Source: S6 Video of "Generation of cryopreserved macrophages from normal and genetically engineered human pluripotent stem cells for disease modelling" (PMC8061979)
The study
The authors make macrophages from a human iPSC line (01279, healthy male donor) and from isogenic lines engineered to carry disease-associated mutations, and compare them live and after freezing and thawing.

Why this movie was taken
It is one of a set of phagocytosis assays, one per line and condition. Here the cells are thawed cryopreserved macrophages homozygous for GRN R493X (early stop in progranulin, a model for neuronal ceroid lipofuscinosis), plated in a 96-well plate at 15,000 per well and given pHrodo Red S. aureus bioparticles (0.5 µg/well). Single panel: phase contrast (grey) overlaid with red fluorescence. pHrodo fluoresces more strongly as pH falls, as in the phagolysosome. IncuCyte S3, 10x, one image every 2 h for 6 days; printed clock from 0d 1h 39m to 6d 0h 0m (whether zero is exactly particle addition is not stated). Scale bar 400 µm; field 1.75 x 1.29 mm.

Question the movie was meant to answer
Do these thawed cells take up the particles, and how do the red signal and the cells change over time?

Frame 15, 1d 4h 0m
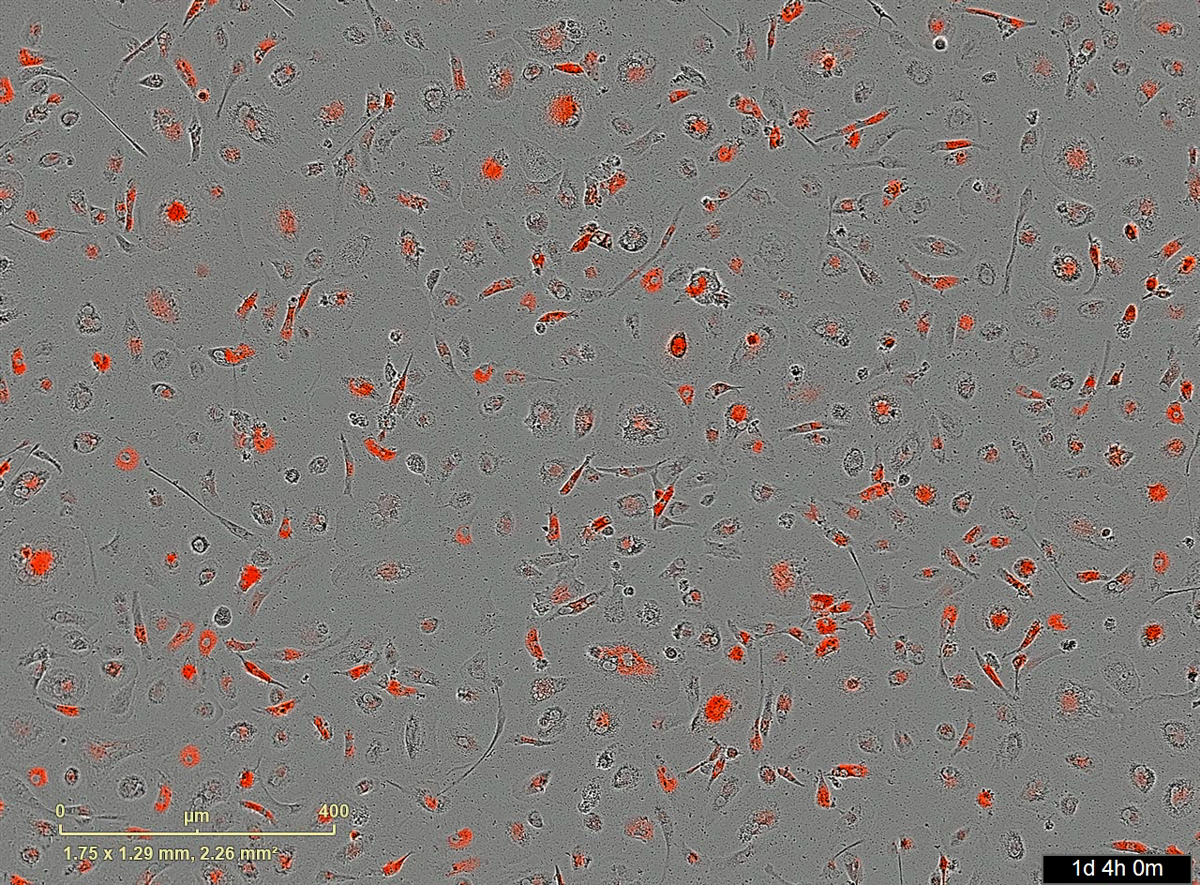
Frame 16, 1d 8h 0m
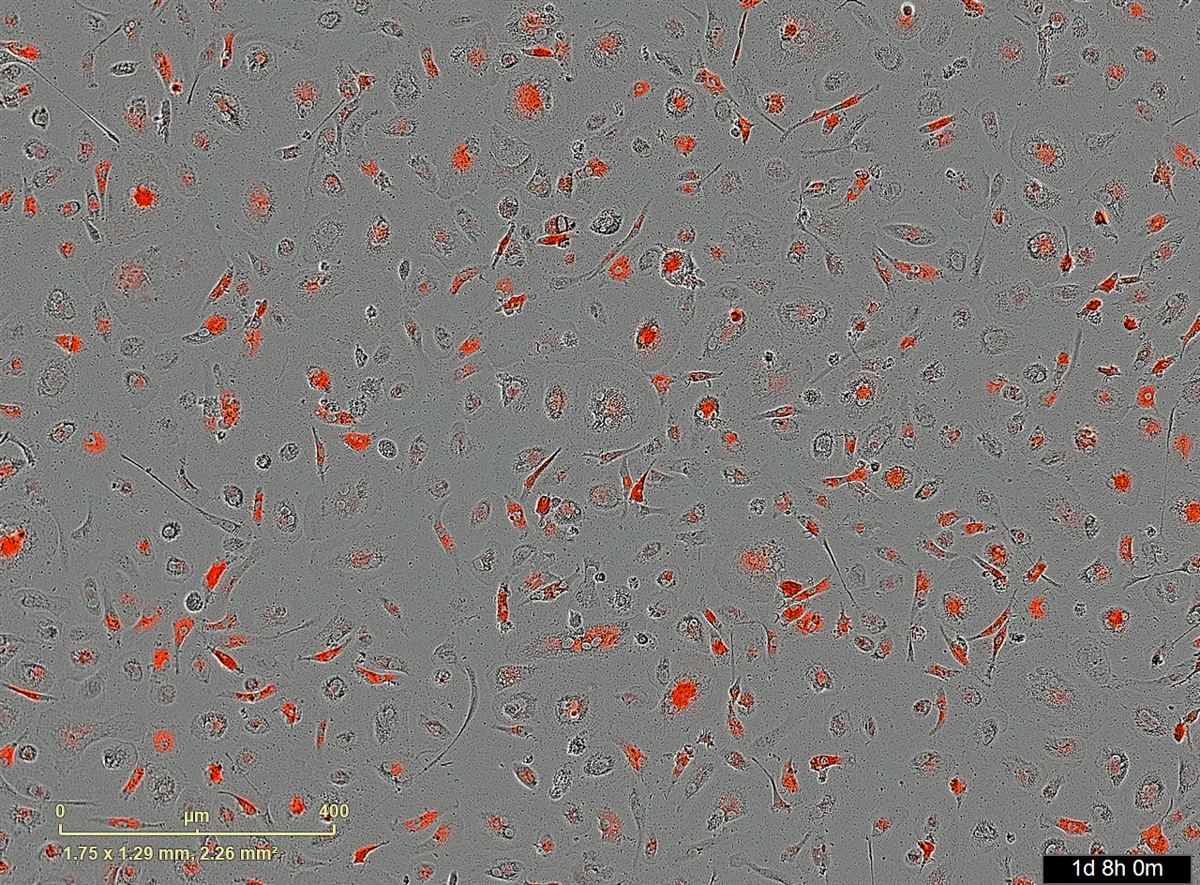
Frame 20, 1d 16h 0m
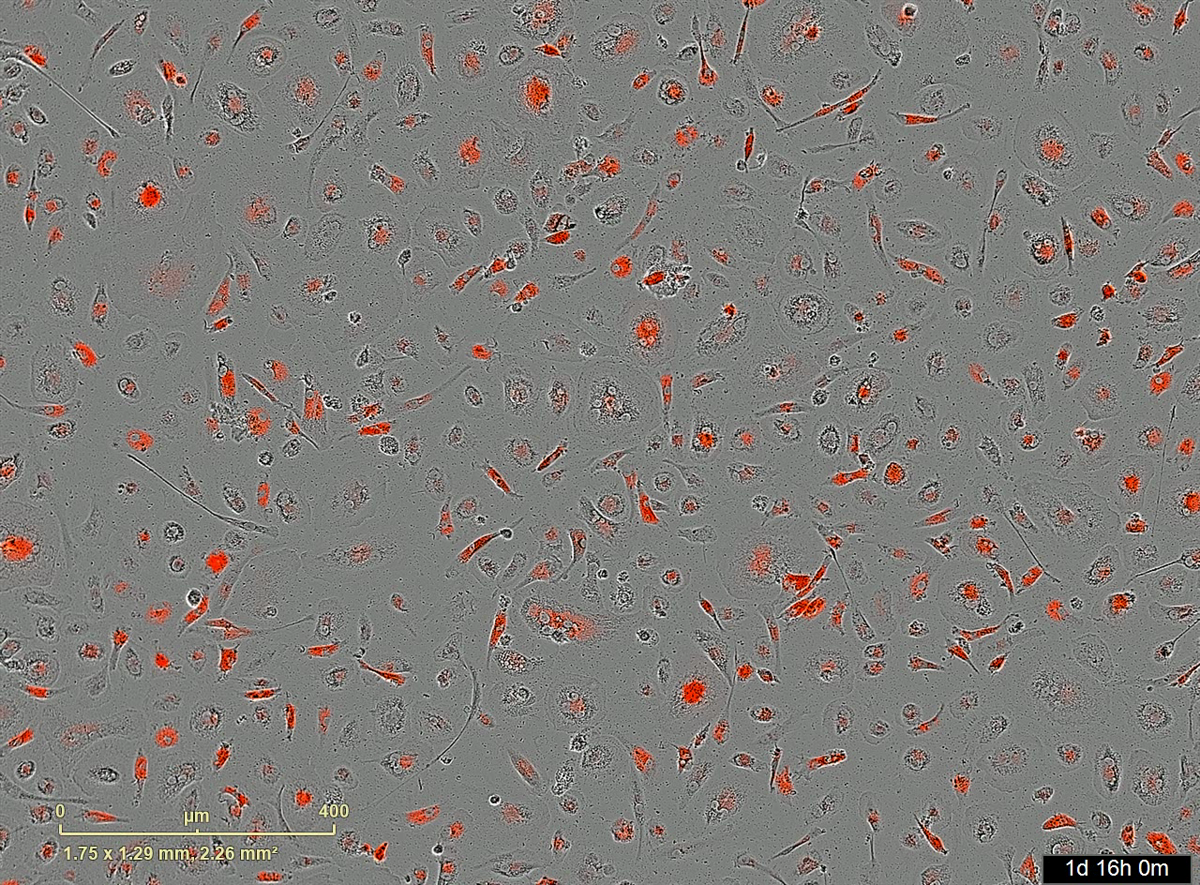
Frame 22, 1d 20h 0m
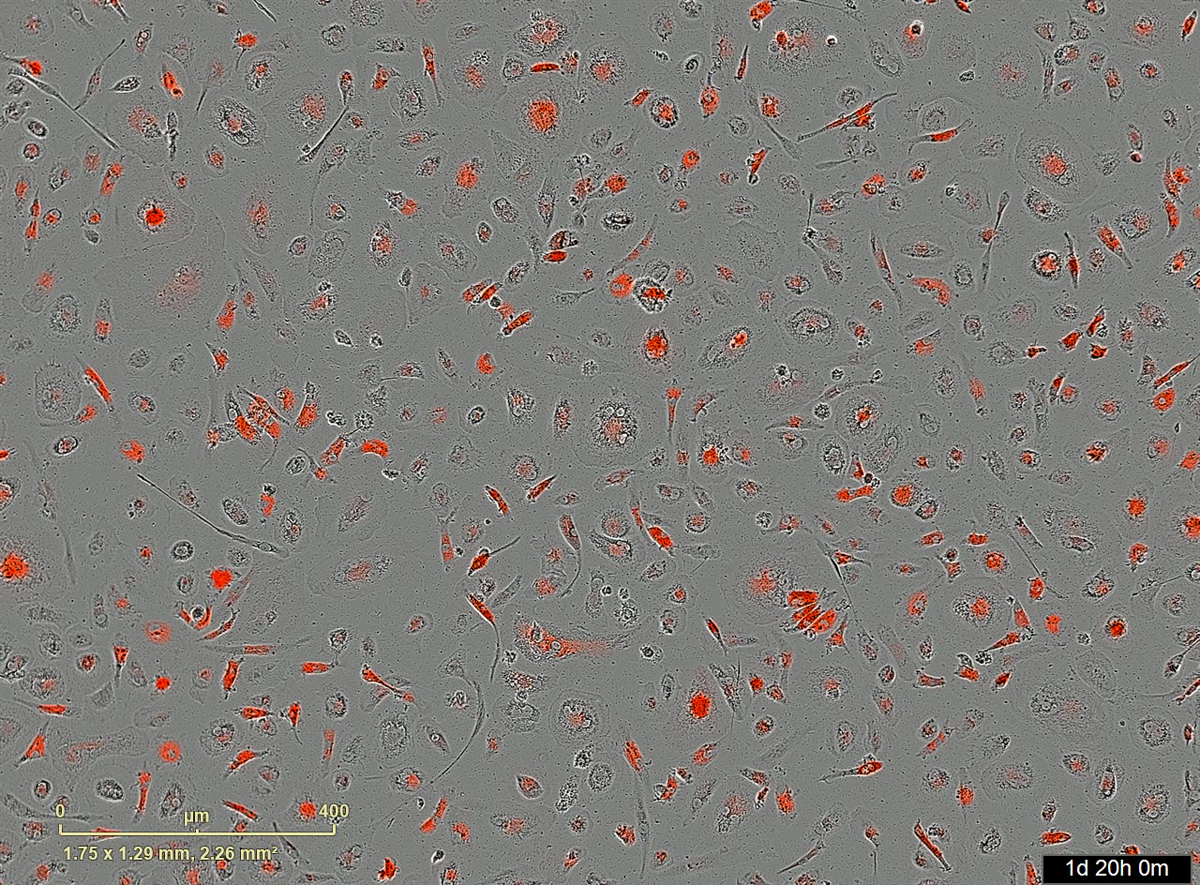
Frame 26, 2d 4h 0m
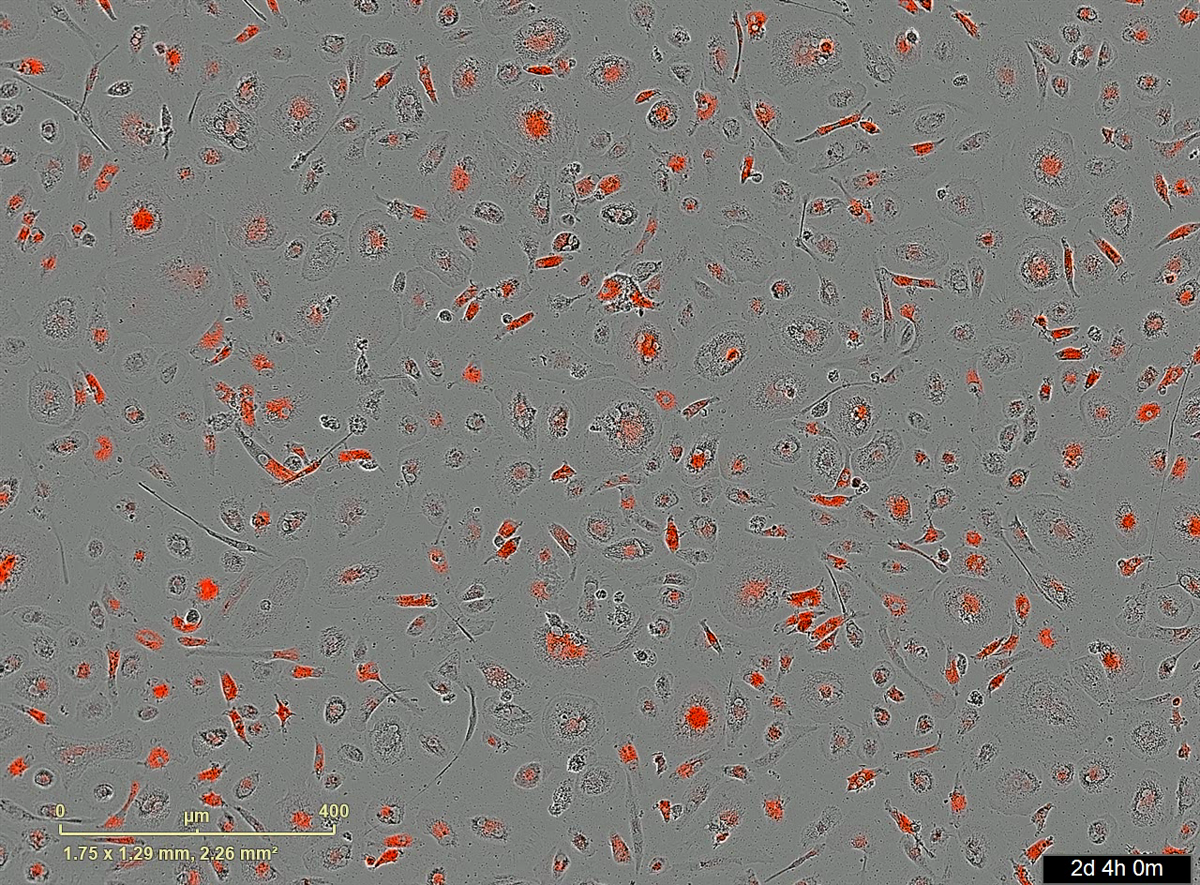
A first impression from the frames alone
Dark specks disappear between cells without a matching gain in acid-held pHrodo. Seen: dark specks stay numerous through the first day, thin mainly from 1d to 3d and are down by about 80% at 6d. Over the same window total pHrodo is flat and then falls. If the specks are unengulfed particles, signal should rise when they are taken up. Inference: slow uptake may be balanced by dye breakdown or fading; specks may be degraded outside cells, detach or be gathered under cells; or late uptake may enter poorly acidified compartments. The last would be the most interesting because early uptake clearly was acidified.

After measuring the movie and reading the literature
Loose specks vanish while macrophage glow slowly fades
Tiny dark specks between the macrophages mostly disappear from day 1 onward in all six movies measured, including normal cells, while the displayed red glow levels off and in five of the six then fades; ordinary slow clean-up offset by gradual loss of glow could explain this, but uptake of the specks was not seen.

Two tests the claim needs could not be run: wells with particles but no cells, and particles with a second, pH-independent dye. A third, local clearing by cells, was run and came out against uptake.

The observation itself is real. Small dark specks lie between cells early on, and the floor is nearly clean at the end. Their density rises over day 1, then falls 90% by day 6 at a strict threshold and 84% with a second mask. Synthetic specks were recovered at 0.86-0.99 in four frames spanning the movie, so the detector does not lose sensitivity. Displayed red peaks near 1d 10h, is 16% below its 1 d value at 78 h, and ends at about half its peak.

It is not special to the progranulin mutant or to thawing. Specks fall in 6 of 6 movies, including parental cells live and thawed. Red falls from 1d to 6d in 5 of 6; live parental cells are the exception and end at their maximum.

The likeliest reading is ordinary, at about even odds: settled particles are slowly removed, mostly by uptake, while red from earlier meals is lost. A two-term balance fits the main movie with a loss half-time near 87 h, matching the late decline. But decay alone fits nearly as well, and the balance fails in the live parental movie.

Against it, ground just vacated by cells is not poorer in specks: the ratio to open ground at the same distance from cells is 1.08, and below 1 in only 5 of 32 frames. Nor are there long-term cleared tracks. Specks shift within 2 h, so refilling could hide clearing, but that is inference. Detachment, breakdown outside cells, or debris remain open. Both live cultures opened carry specks, so thaw debris alone is unlikely.

The paper's own plot weakens the mismatch. For thawed progranulin-mutant cells, averaged red rises about 2.5-fold from 24 to 78 h, while specks vanish here, and falls only about 12% later. The movie is at 71% of its peak at 4 h, when the plotted mean is near zero. Display scaling, background removal or an unrepresentative well could explain this; the files do not say.

Late uptake into poorly acidified compartments is untested and has no support. The nearest paper opened already shows an S. aureus pHrodo plateau, and another shows that the signal reflects degradation as well as uptake. What is left as new is the speck count, with its cause open.

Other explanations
1. The overlay or this well does not represent the measured red signal (about 50% as part of the cause, 15% as all of the mismatch). For: Fig 5 a3 and S4 Fig show GRN cryopreserved red rising about 2.5-fold between 24 and 78 h, exactly while specks thin, then falling about 12% by 142 h. Movie red is already 71% of its peak at 4 h, where the plotted mean is near zero; S1 is 34% of peak at 4 h against about 4% in the plot. The plot is a background-subtracted mean over runs (n=19 cryopreserved). Against as sole cause: display clipping would not create a 48% fall.
2. Loss without uptake: detachment, breakdown outside cells, or collection on or under cells (25%). For: just-vacated ground is not depleted (5 of 32 frames below 1); specks seen over or under one giant cell while open floor was cleaner (S2 frame 26). Against: nothing direct; needs cell-free wells.
3. Debris rather than particles (20%, overlaps with 2). Thaw debris alone is unlikely: both live cultures opened (S1, S5) have the specks. General culture debris is not excluded.
4. Late uptake into poorly acidified compartments (4%). No pH-independent dye, so untestable here; the speck loss is the same in parental cells, and the paper's averaged red rises in that window.
5. Focus, detection or registration artefact (<3%). Synthetic specks recovered at 0.86-0.99 throughout; registered pairs align.

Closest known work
Nearest: PMC5012892 (opened), IncuCyte pHrodo assay in mouse macrophages. Same: S. aureus signal reaches a plateau (about 5 h, constant to 24 h); cytochalasin D lowers and bafilomycin abolishes E. coli signal. Differs: 24 h, higher dose, and no count of free particles in the passages read. Left as new: only the free-speck decline over 6 days beside the red trace, with cause untested.
PMC10954694 (opened): iPSC microglia with pHrodo synaptosomes; pHrodo signal depends on degradation as well as uptake. Different cells, cargo and mutation.
PMC12377716 (opened): Stx2 loss gives more uptake, weaker acidification and poor clearance; the exotic reading shown properly with inside/outside labels.
PMC12218935 and PMC7221108 (abstracts in search only): progranulin and phagocytic receptors; LRRK2 on phagosomes. Neither abstract opening addresses this effect.

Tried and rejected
Following single specks over 2 h: near chance, abandoned. Cleared tracks, long-term: none, density flat or higher on often-covered ground, late values contaminated by lamella texture. Just-vacated ground: not depleted, median ratio 1.08, below 1 in 5 of 32 frames; against the uptake reading. Red in specks: none meaningful. Loss of detector sensitivity: excluded by synthetic specks. Focus: sharpness nearly stable. Faint-tail loss: high-threshold red also falls. Two-term fit: good in 5 of 6, fails in S1, and decay alone is nearly as good. S8 red peaks in frame 1, when the background is reddish, so its early trace is unreliable. Checks returned no output and were re-run in smaller form.

